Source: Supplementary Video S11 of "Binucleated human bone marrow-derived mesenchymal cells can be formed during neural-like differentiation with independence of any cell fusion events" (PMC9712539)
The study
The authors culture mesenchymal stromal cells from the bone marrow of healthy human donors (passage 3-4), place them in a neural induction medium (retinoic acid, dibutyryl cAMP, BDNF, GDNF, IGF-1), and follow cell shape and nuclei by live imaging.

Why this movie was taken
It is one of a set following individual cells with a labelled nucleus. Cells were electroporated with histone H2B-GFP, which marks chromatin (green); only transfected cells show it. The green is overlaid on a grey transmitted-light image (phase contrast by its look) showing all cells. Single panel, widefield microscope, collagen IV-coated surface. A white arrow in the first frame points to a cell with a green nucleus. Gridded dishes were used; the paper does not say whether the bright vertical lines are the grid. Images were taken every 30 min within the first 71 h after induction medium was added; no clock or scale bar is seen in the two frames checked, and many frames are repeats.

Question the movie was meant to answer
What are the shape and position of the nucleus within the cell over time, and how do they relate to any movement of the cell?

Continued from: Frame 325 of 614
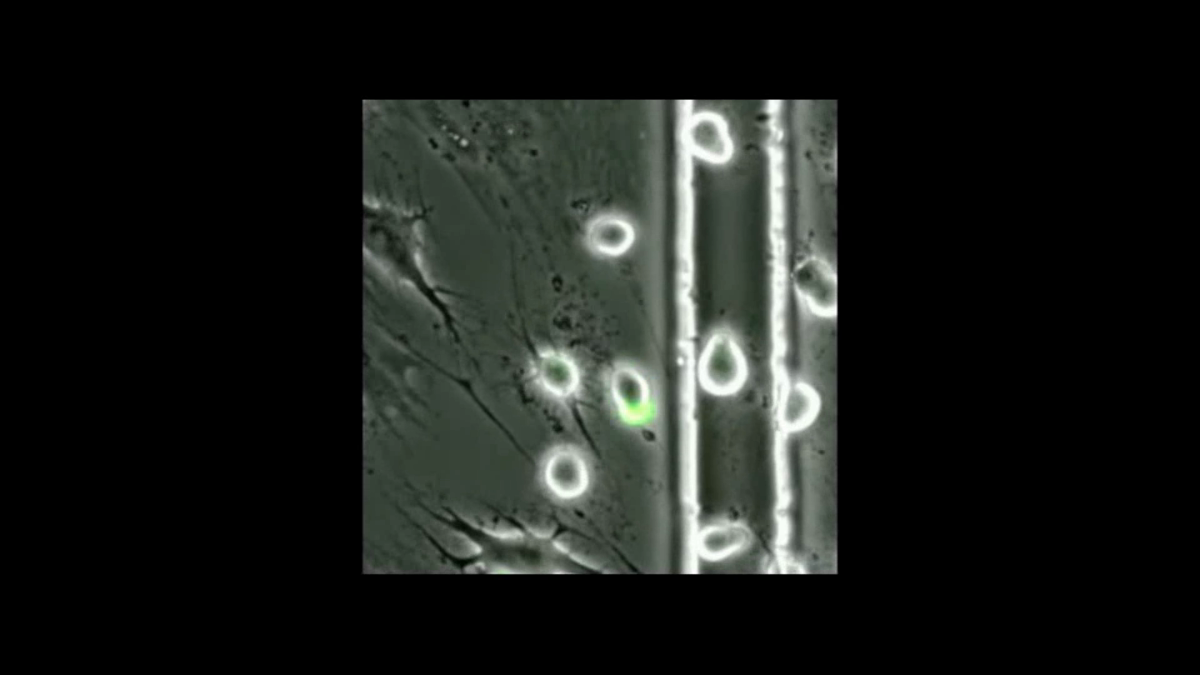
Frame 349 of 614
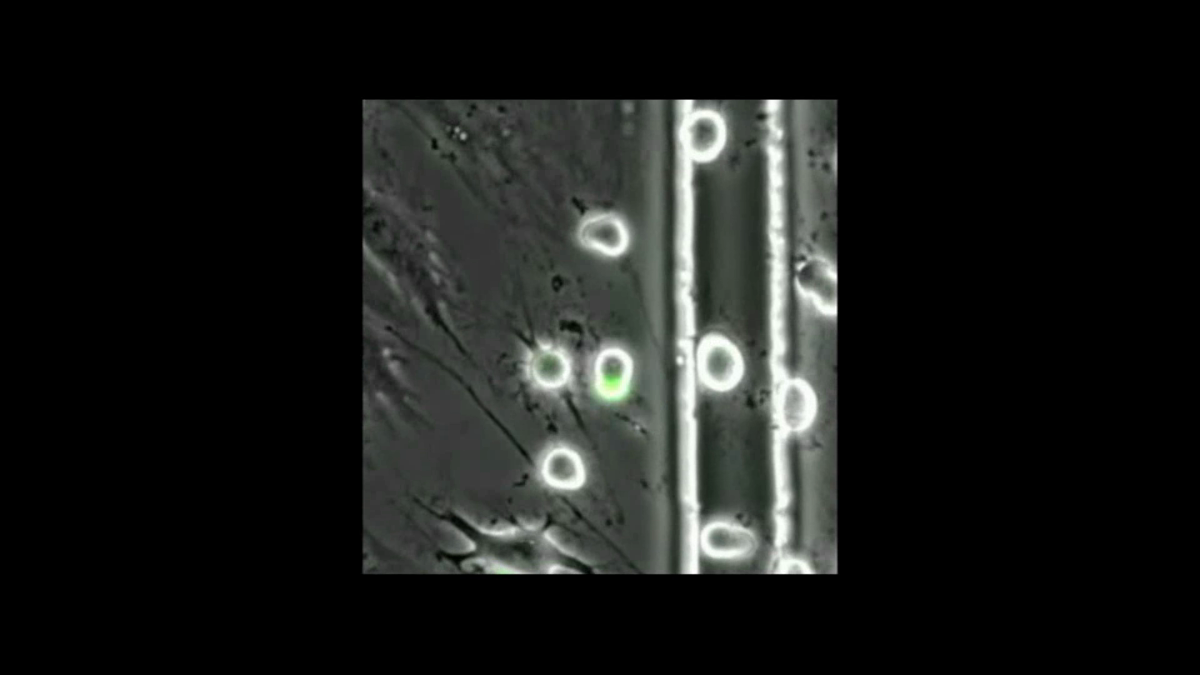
The marked cell turns back, so its earlier travel was not sustained directional migration. It first moves very little, then pivots until the H2B-labelled nucleus faces the groove and rounds from a cap into a ball bulging beyond the cytoplasm. It then swings upright and shifts about half a cell length toward the fringed neighbour, with the nucleus now on a trailing or lateral side. A leading nucleus is therefore not a rule here; pivoting and sliding of a loosely tethered cell fit better than steered crawling. The nucleus ends as a blunter mass within the shared halo, through less outward squeezing or a tilt of the cell, and remains unfragmented.

The beaded strand reappears joined to its knob, so it was probably obscured rather than broken earlier; only now does it fall to faint remnants. The neighbour and the groove cell round further, while the cell below stretches and recompacts again, and the multipolar cell draws in between its processes. The far cell completes its respreading: its halo is gone and its dark spindle fades into a low-contrast sheet, as expected when a cell becomes very thin.

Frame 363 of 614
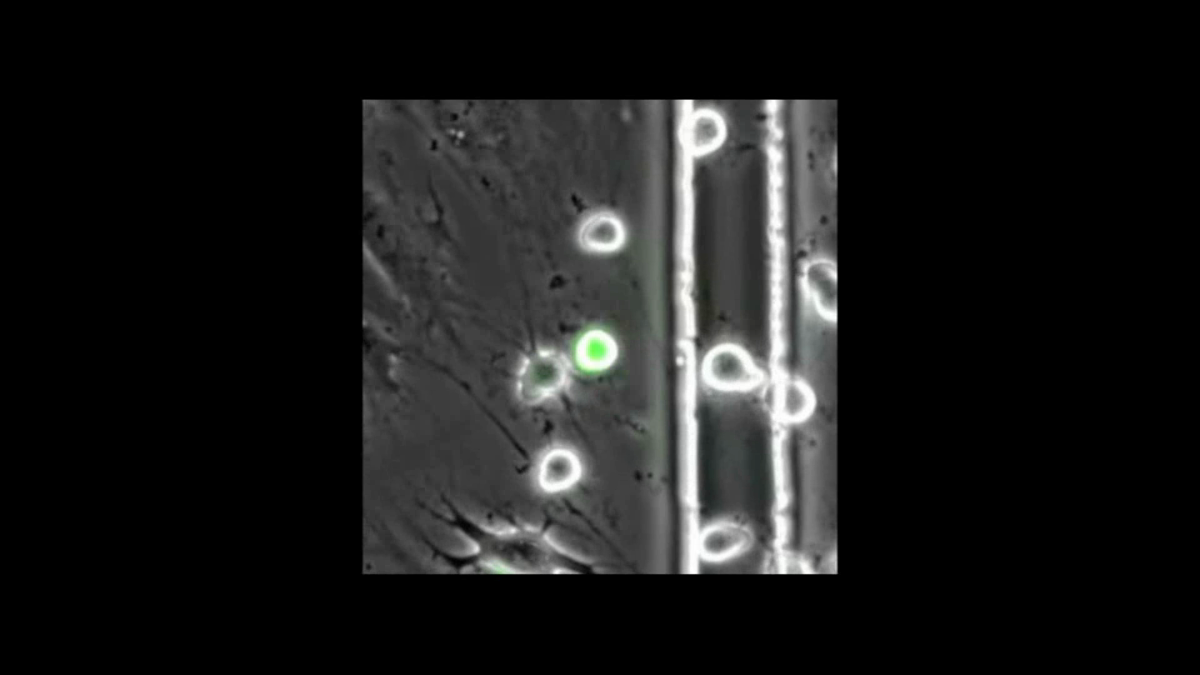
The marked cell rolls up into a sphere with its nucleus at the centre, and this comes with real displacement. It first tilts and edges toward the groove, its H2B-labelled nucleus spread along the groove-facing flank while a faint, thin fringe appears on the opposite side. By the next image it has reversed, moving a little less than one cell diameter to the fringed neighbour, and the nucleus reappears as one round, central mass. Cortical tension may have rounded the cell and drawn the nucleus inward, but a cell tipped end-on would look the same, and the earlier central position did not last. The reversal again argues against steady migration. Mitotic rounding is possible, though no plate or separating chromatin is visible.

The fringed neighbour loses its even halo and becomes ragged and broader, suggesting partial respreading or vigorous ruffling. The groove cell first tilts with a thin cap, then points a short, tapered protrusion toward the groove's far edge, so rounded cells can still protrude. The far respread cell stays so flat that only faint edges and fine branched strands mark it.

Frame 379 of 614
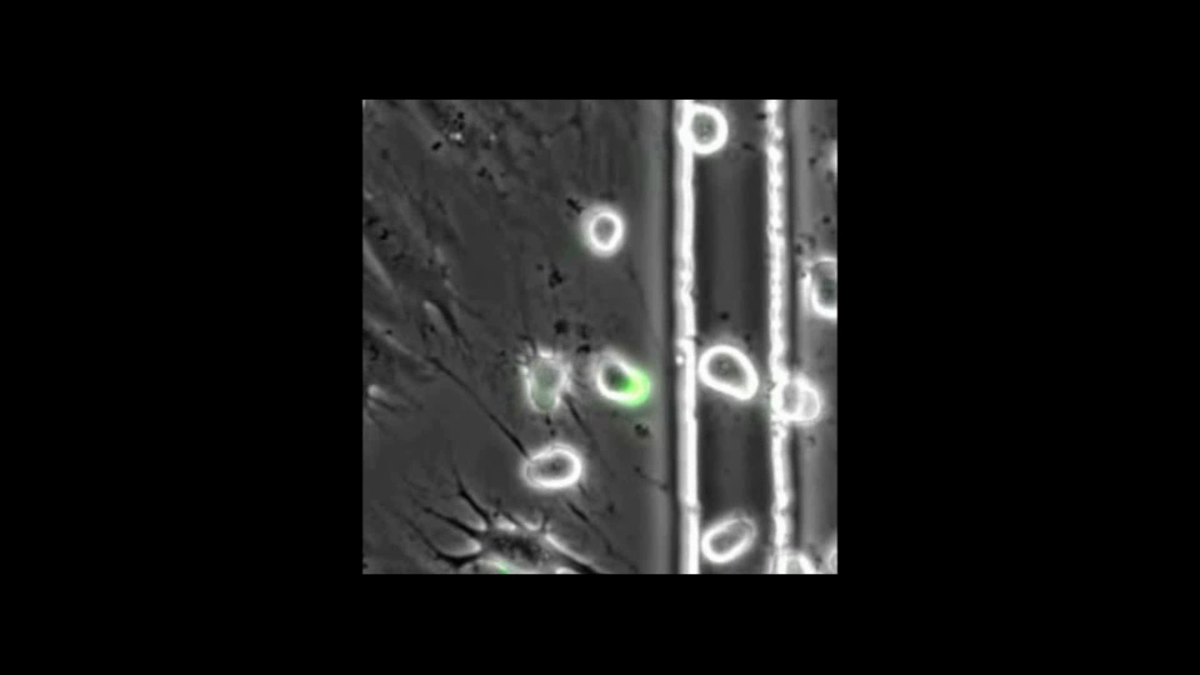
The marked cell leaves its spherical state and becomes polar again, so the central nucleus was another brief configuration. Within one sampling step the cell stretches into an oblique oval directed toward the groove, with its H2B-labelled nucleus capping the leading end. In the next it shortens, turns more squarely toward the groove and advances slightly. Total travel is just under one cell diameter and reverses the previous step, so nucleus-first movement recurs without sustained direction. Uneven cortical contraction could squeeze the nucleus to one pole as the cell slides, but an end-on cell tipping onto its side would look similar. The nucleus remains a single mass with a tail into the body, which argues against the sphere having been a dividing cell.

The groove cell loses its tapered protrusion and becomes a blunt oval, so that extension was transient. The fringed neighbour narrows into a teardrop, weakening the case for respreading. The cell below rounds evenly, then stretches toward its old strand, while the multipolar cell's margin draws in farther between its persistent processes.

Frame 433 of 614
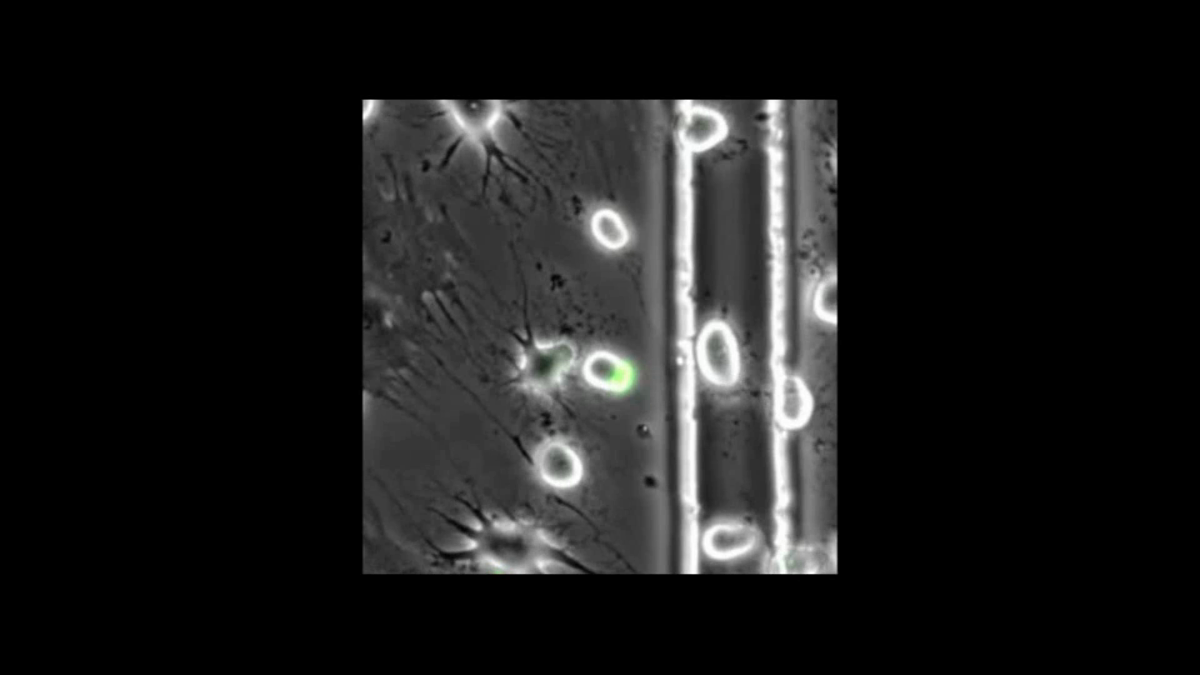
The marked cell keeps its polarity through this interval: the H2B-labelled nucleus stays at the groove-facing pole while the whole cell rocks. The long axis swings from oblique to nearly level, steeply upright, and back, with net travel of about a third of a cell length. Nucleus and axis turn together, so rocking of a loosely attached cell fits better than motors moving the nucleus around the cortex; both poles move about equally, so neither end is an obvious anchor. The label's bulge varies, probably with squeezing or tilt, but one mass persists.

The fringed neighbour changes late. It loses its halo and darkens, spreads a lobe toward the marked cell, and a dark process stands out along a faint earlier strand. This revives the case for respreading, perhaps with a process rebuilt on a retraction fibre. A granular flat cell at the field's edge does the opposite, contracting abruptly into a bright body among branched strands, so retraction is still starting in some cells. The groove cell alternately rounds and lengthens, with a brief thin cap.

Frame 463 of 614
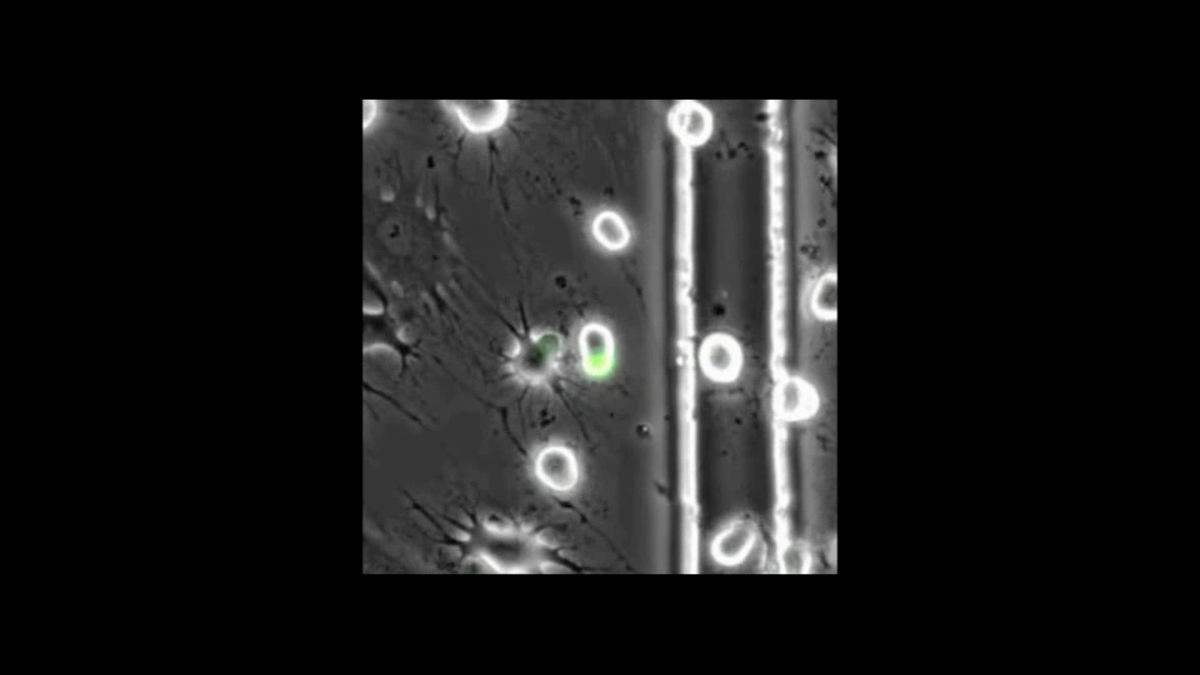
The marked cell keeps pivoting with its nucleus fixed at one pole. Its axis swings from nearly level to steep, briefly tilts back as the body shortens, then turns upright. The H2B-labelled nucleus ends pointing toward the cell below rather than the groove, so its alignment with the groove was not a stable orientation. The cell shifts by less than half its length, which again fits a loosely anchored cell turning as a unit rather than migration. The nuclear mass remains single.

The fringed neighbour does not go on spreading: its body becomes smaller and rounder, its lobe condenses into an oval, and fine strands radiate more clearly. The lobe's faint tint could be weak H2B-GFP in an eccentric nucleus, or autofluorescence.

Retraction still spreads among flat cells. One at the field edge pulls in its tapered bases and rounds, leaving thin strands; late on, another draws into a dark, concave body between anchored processes, as contractile tension would produce. The groove cell rounds abruptly at the end.

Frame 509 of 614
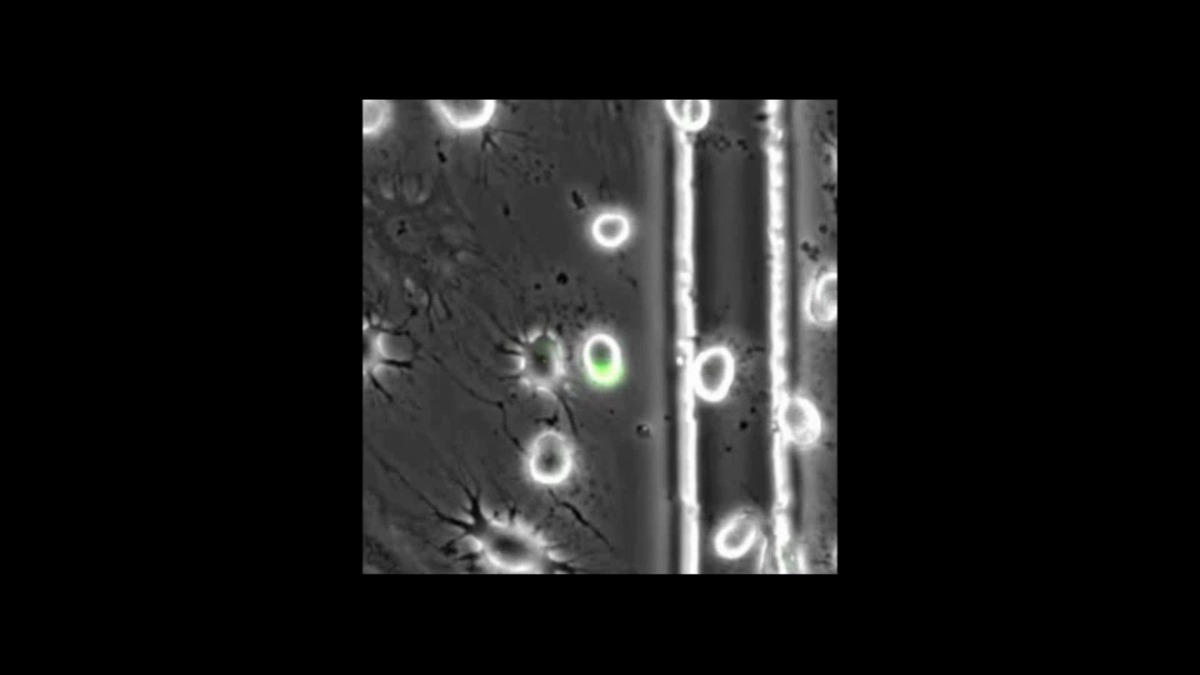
The marked cell keeps swinging with its nucleus held at one pole. Its axis turns level, with the H2B-labelled end toward the groove, stays near level in the next image, then swings down until nearly upright again. The nucleus bulges most as the body stretches obliquely mid-swing, with a ragged fringe at the rear, then settles as a crescent cap when the cell shortens. Cortical squeezing could cause this, or tilt. Net travel is small and the mass stays single.

The fringed neighbour's tinted lobe disappears late into its body, and the faint signal then lies within the narrowed cell. This favours a weakly labelled, eccentric nucleus drawn back inward, though the cell may have tipped.

An out-of-focus body with patchy H2B signal appears in a single image over the groove, then vanishes, probably a detached, perhaps dying, transfected cell drifting past.

The far respread cell remains flat, with a nucleus and dark nucleoli visible. Its margin draws into deep scallops between fine strands and then relaxes, so the edge is under tension but the body does not gather again. The multipolar cell condenses around a thick, branched process, and the groove cell lengthens against the groove's near edge.

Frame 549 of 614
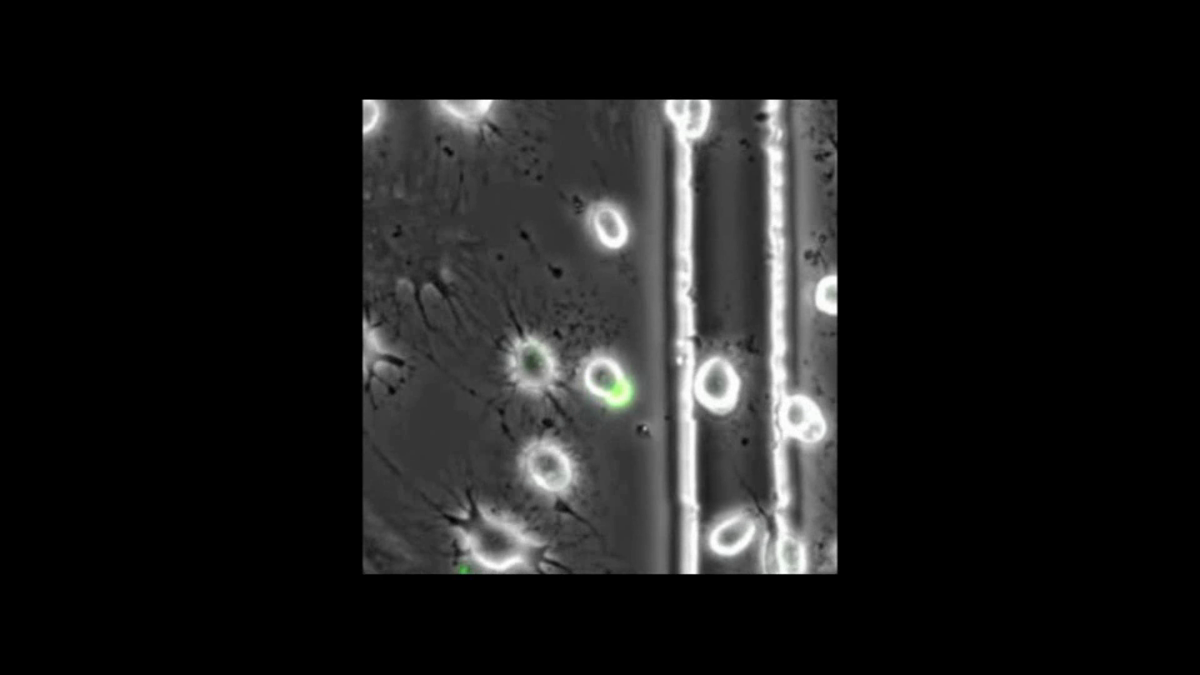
The marked cell at first rocks only slightly, nearly upright with its H2B-labelled nucleus capping the lower pole. Late on it lengthens slightly, and between the last two images it tilts back toward the groove while the nucleus changes from a broad cap into a compact ball joined to the cytoplasm at a narrow waist. Cortical actomyosin tightening at that waist could squeeze the nucleus outward, or the tilt may expose a shape already present. Net travel is about a third of a cell length, so this is again mainly pivoting and nuclear protrusion without migration; the single mass does not suggest division.

The fringed neighbour rounds up, and its faint signal moves from one side to the centre, supporting inward movement of a weakly labelled nucleus. The groove cell and the ring-like cell show no such tint and the cell below only a weaker trace, which favours weak H2B-GFP over general autofluorescence.

The cell below alternates twice between sideways stretching and rounding, so its contraction is repeated and reversible. The large flat cell's margin keeps scalloping between anchored strands.

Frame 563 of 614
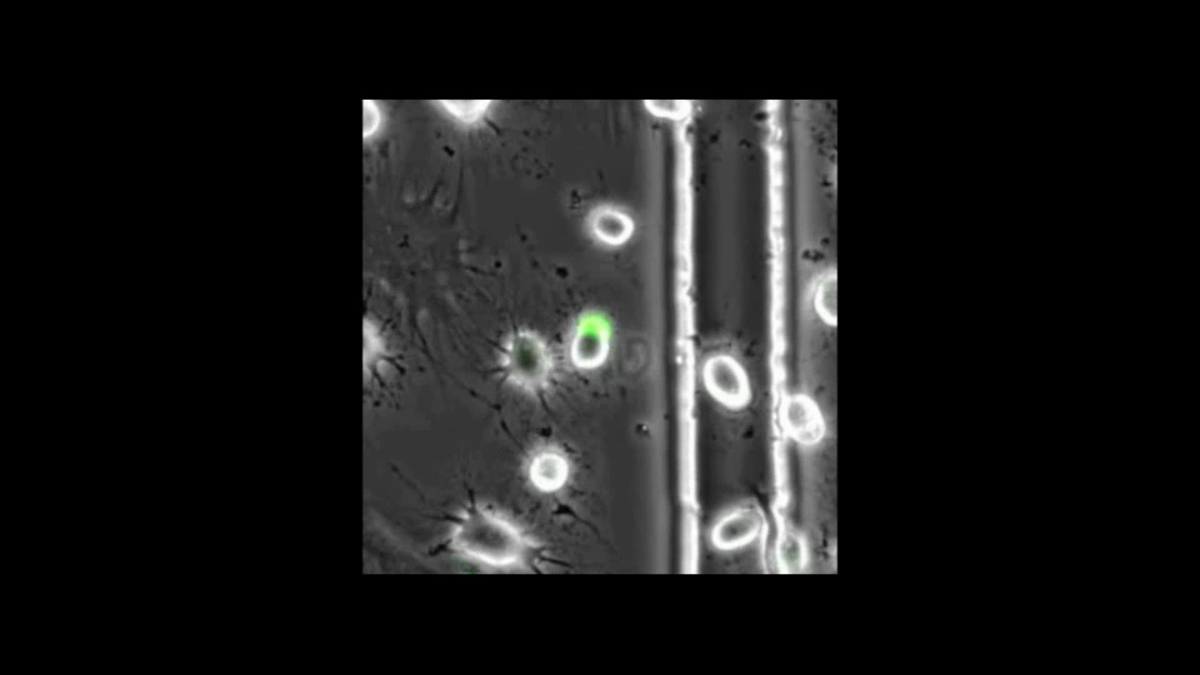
The marked cell reverses its orientation again while keeping its nucleus at one pole. Within one sampling step the H2B-labelled end swings by about a right angle, from facing the groove and the cell below to the opposite side, and the body shifts by more than half its length, away from where the nucleus had been pointing. A smaller step brings it almost upright. The nuclear lobe persists, but the narrow waist broadens into a smoother junction. The constriction may have relaxed, or the turn may show a different side. Either way, the waist did not lead to separation, and the nuclear mass stays single.

The cell below rounds abruptly with a cluster of blebs on one side, then becomes a smaller, smooth sphere as they vanish. In other cells, such transient blebs reflect cortical contraction; early apoptosis or mitotic rounding remain possible without a nuclear label here. The small dark body briefly beside it could be shed material or drifting debris.

The groove cell lengthens obliquely, and the multipolar cell smooths into an oval between thinner processes, continuing its retraction.

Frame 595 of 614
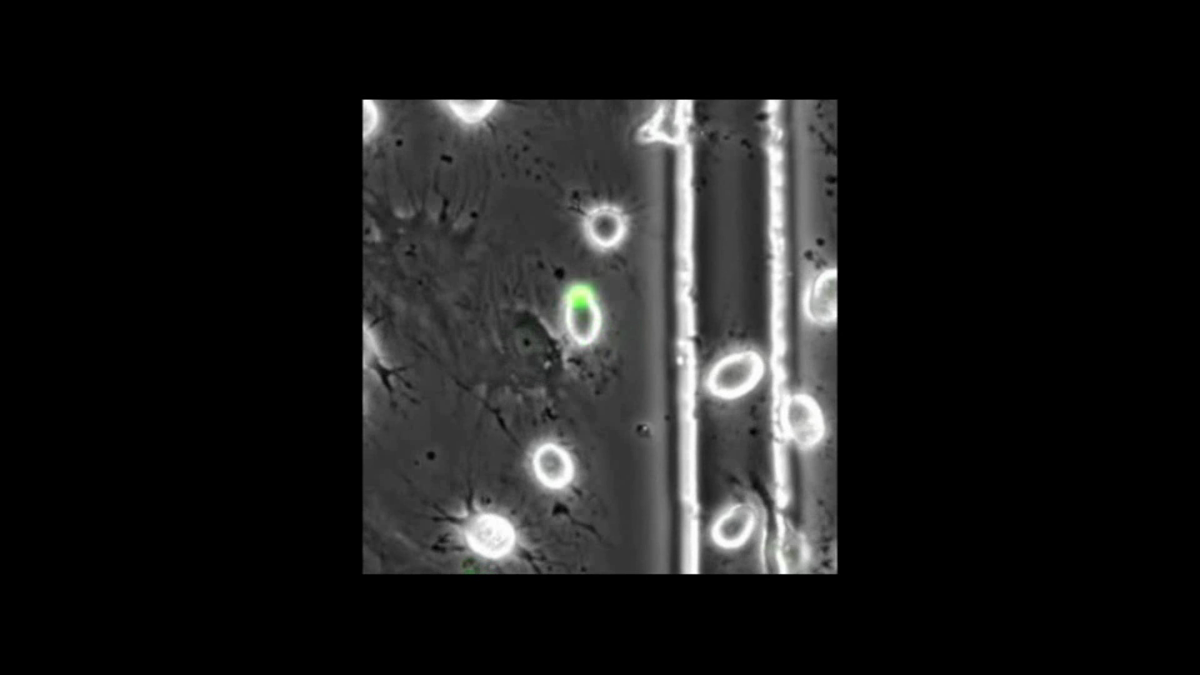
The fringed neighbour abruptly respreads, showing that its rounding was reversible and not death. Most of its halo vanishes between two images, and it flattens into a dark, thin sheet that broadens further, probably as new adhesions and actin-driven protrusion overcome cortical contraction. An oval nucleus with one dark nucleolus comes into view, much as this cell looked while it was still flat, and fits interphase; the faint tint over it favours weak H2B-GFP, though autofluorescence is not excluded.

The marked cell stays rounded. It swings its H2B-labelled pole toward the groove, where the nucleus forms a crescent, while the neighbour is still round, so contact with the spreading sheet did not start this turn. The neighbour's new edge reaches its rear only in the following image. The cell then turns upright and shifts about half a cell length, nucleus first. The neighbour may have nudged this last move, although similar swings occurred before. The mass remains single.

Elsewhere, an oval cell on the groove's edge becomes angular and pointed, whereas the multipolar cell rounds into a bright body with its processes still attached. The formerly blebbing cell remains one intact oval, weakening apoptosis or division as explanations.

